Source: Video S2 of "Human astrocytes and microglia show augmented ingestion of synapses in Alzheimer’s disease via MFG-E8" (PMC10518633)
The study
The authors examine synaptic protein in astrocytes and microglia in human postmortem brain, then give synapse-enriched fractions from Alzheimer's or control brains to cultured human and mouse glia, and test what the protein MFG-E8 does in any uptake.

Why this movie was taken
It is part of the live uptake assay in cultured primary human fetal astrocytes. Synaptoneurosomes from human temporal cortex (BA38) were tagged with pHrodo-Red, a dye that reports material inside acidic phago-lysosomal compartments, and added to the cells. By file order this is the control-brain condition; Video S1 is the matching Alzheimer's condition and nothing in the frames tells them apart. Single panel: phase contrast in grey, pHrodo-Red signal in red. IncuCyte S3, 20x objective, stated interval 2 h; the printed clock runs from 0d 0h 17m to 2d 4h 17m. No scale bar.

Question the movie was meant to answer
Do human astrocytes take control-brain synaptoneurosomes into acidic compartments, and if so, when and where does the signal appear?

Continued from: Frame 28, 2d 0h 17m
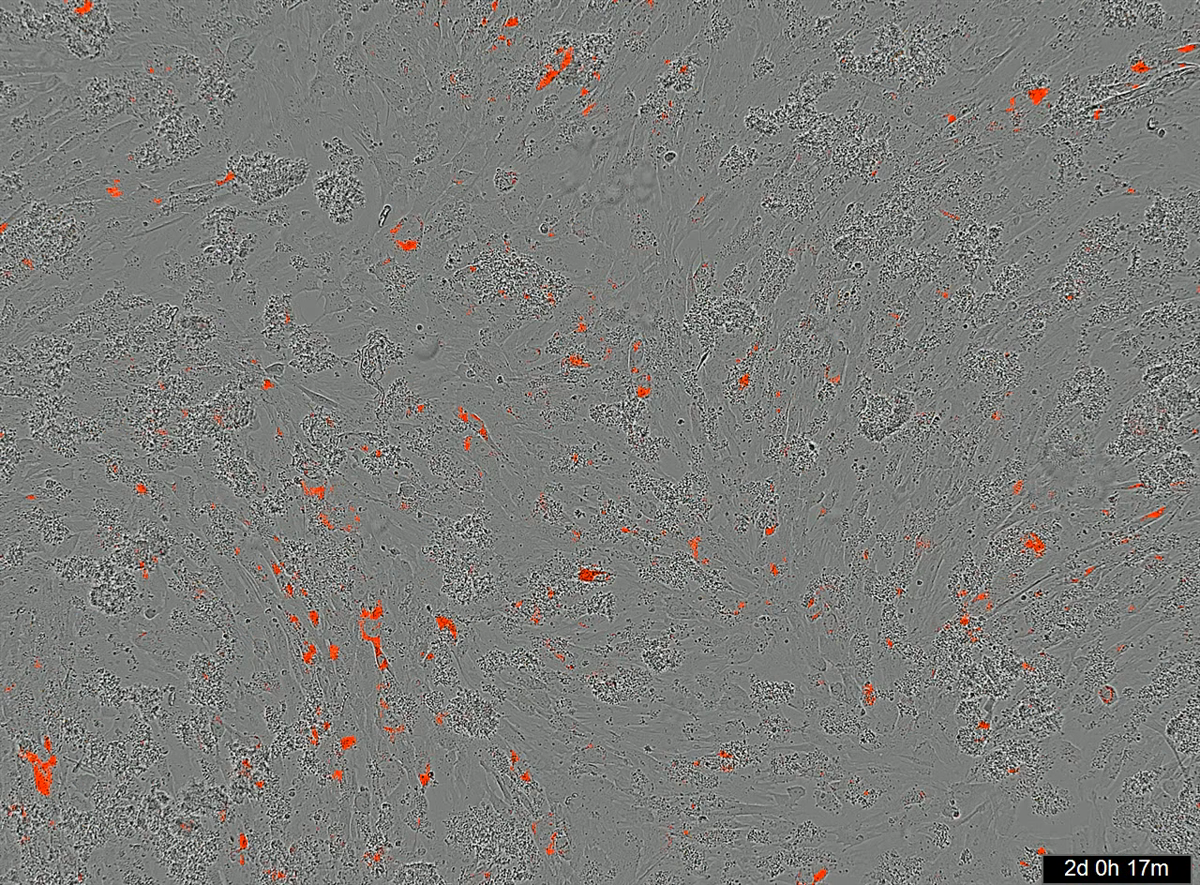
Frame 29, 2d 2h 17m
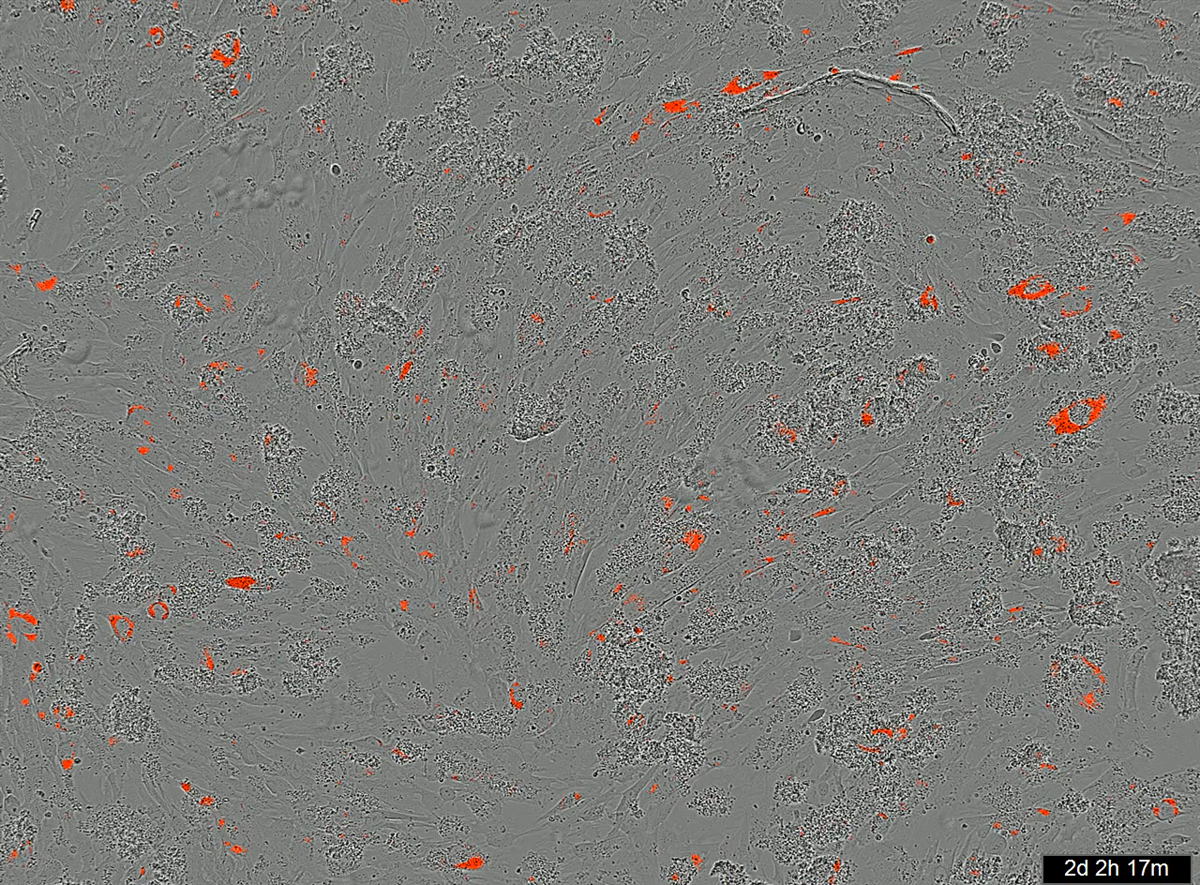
The astrocytes keep holding and repacking acidified cargo, with no clear rise where the views overlap. The imaged area has jumped back by about a third of its width, so the loaded cells at the right are re-entering view, not new uptake. One has thick pHrodo deposits around a pale oval and is probably the heavily loaded cell that formed a ring at 23 h. If so, the ring's persistence supports a single cell with phagolysosomes around its nucleus.

At the left, a compact patch opens into a ring, and a second ring appears beside a clump where only small deposits lay. Spreading around a nucleus probably explains the first; gathering, further acidification or an arriving loaded cell could explain the second. The dense patch in the neighbouring clump barely moves. Near the centre, the former rosette persists as a compact patch, while the arc below it loosens into fine puncta beside a pale oval, so neighbouring cells pack and spread their cargo independently. Most clumped material stays dark.

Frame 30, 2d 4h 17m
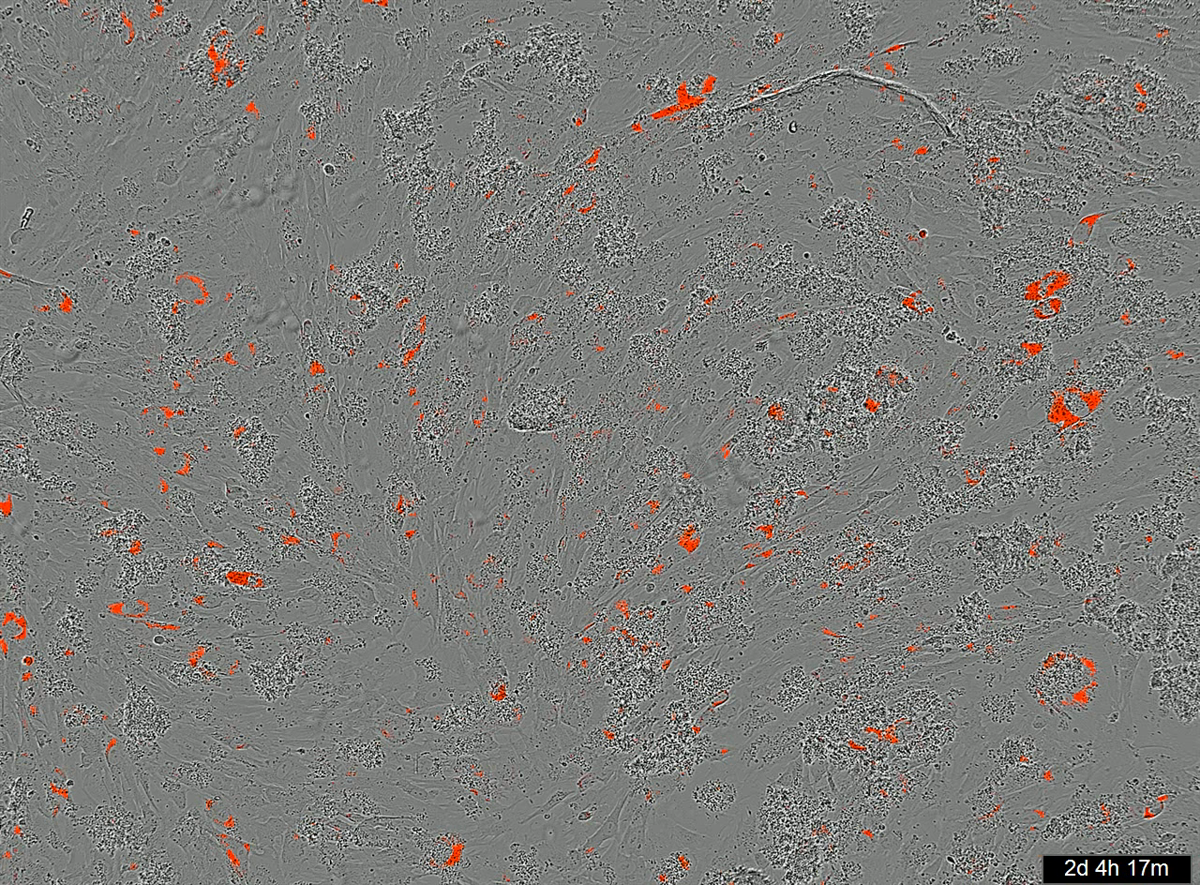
The astrocytes are still accumulating acidified cargo at the last time point: the area with pHrodo signal grows by about 30% in two hours, with gains in every part of the sheet and many more separate deposits. A slightly sharper image may exaggerate the step, but nothing suggests a plateau. The field is nearly still, so the repacking is real. The heavily loaded cell on the right keeps deposits around a pale oval, but its ring has opened into thick lobes, supporting phagolysosomes shifting around one nucleus. Above it, the dense ring and its fainter neighbour give way to two adjoining dense rings, probably two loaded cells drawing together as the fainter one's cargo clusters or acidifies further.

At the lower right, scattered deposits now ring a rounded granular clump. That ring is too wide for a nucleus, so one or more loaded cells probably wrap the clump's edge, and not every ring need mark a nucleus. At the left, two rings flatten into elongated deposits, while the dense patch nearby barely moves.

Over two days, control-brain material evidently reached acidic compartments, first detectably by about 2 h and unevenly between cells; most clumped material stayed dark.

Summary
Astrocytes bind synaptic debris, engulf it by remodelling actin, and deliver it to phagosomes that acidify and fuse with lysosomes. pHrodo-Red reports that last stage. The sheet was almost bare at 0d 0h 0m; by 17 min synaptoneurosome clumps lay on it without visible signal. Granular material covered about a third of the sheet by 2 h, probably by settling, then drew in to about a quarter by 8 h. The first faint puncta appeared by 2 h 17 min. Signal stayed sparse to 12 h, spread by 14–16 h, rose clearly by 22 h, and again from 26 h.

Accumulation continued to the end, in steps. In the part of the sheet visible throughout, signal area grew about fourfold from 1d 6h to 2d 4h, with two to three times as many deposits. The steepest steps, to 1d 8h and to 2d 4h, may be exaggerated by sharper images, but no plateau is shown. Meanwhile puncta, crescents, rings and compact patches interchanged within hours. Loading remained uneven, and most clumped material stayed dark.

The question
Partly answered. Control-brain material evidently enters acidic compartments: signal is absent at 0d 0h 17m, detectable by 2 h 17 min, widespread by 1d 6h and still rising at 2d 4h. It appears as puncta along elongated astrocytes and beside clumps, later as crescents and rings around pale ovals, probably nuclei, which favours an intracellular location. In the companion recording (probably Alzheimer's material) a few thick clumps already give a diffuse haze at 17 min, so signal over a clump alone does not prove uptake. No such haze is visible here at 17 min.

Cell identity is not settled. The authors describe the cultures as GFAP-expressing, but no marker here separates astrocytes from contaminating microglia, and clumps hide borders. Timing is limited to about 2 h, and the field shifts. Without an engulfment or acidification blocker, or untagged controls, the movie cannot separate uptake from acidification rates. The late rise could include cargo engulfed early, since other cultured astrocytes fuse phagosomes with lysosomes slowly and take almost two weeks to degrade dead cells (PMC4865996). This movie alone cannot show a difference from Alzheimer's material.

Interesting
1. A few cells hold far more acidified cargo than their neighbours, clearest on the right at 1d 22h and 2d 4h. They could be a more phagocytic astrocyte state, microglia, or cells that met more cargo. The unevenness is fairly certain, its cause unknown. Staining for GFAP and IBA1 after imaging, or sorting cells by pHrodo for RNA sequencing, would test this.

2. Rings open, close and condense within hours, once within 51 minutes. Phagolysosomes may cycle between dispersed and perinuclear positions, or follow changing cell shape. In macrophages, late phagosomes move equally in both directions along microtubules (PMC11130734), which would allow such cycling. I am moderately sure of the movement but not its mechanism. Imaging every few minutes with membrane, nuclear and LAMP1 labels, with and without dynein inhibition, would separate these.

3. At 2d 4h, acidified deposits surround a wide granular clump whose interior stays largely dark. Cells may nibble large aggregates from their edges, so aggregate size could limit uptake. This is tentative. Confocal imaging with a pH-independent second dye, and size-fractionated cargo, would test it.

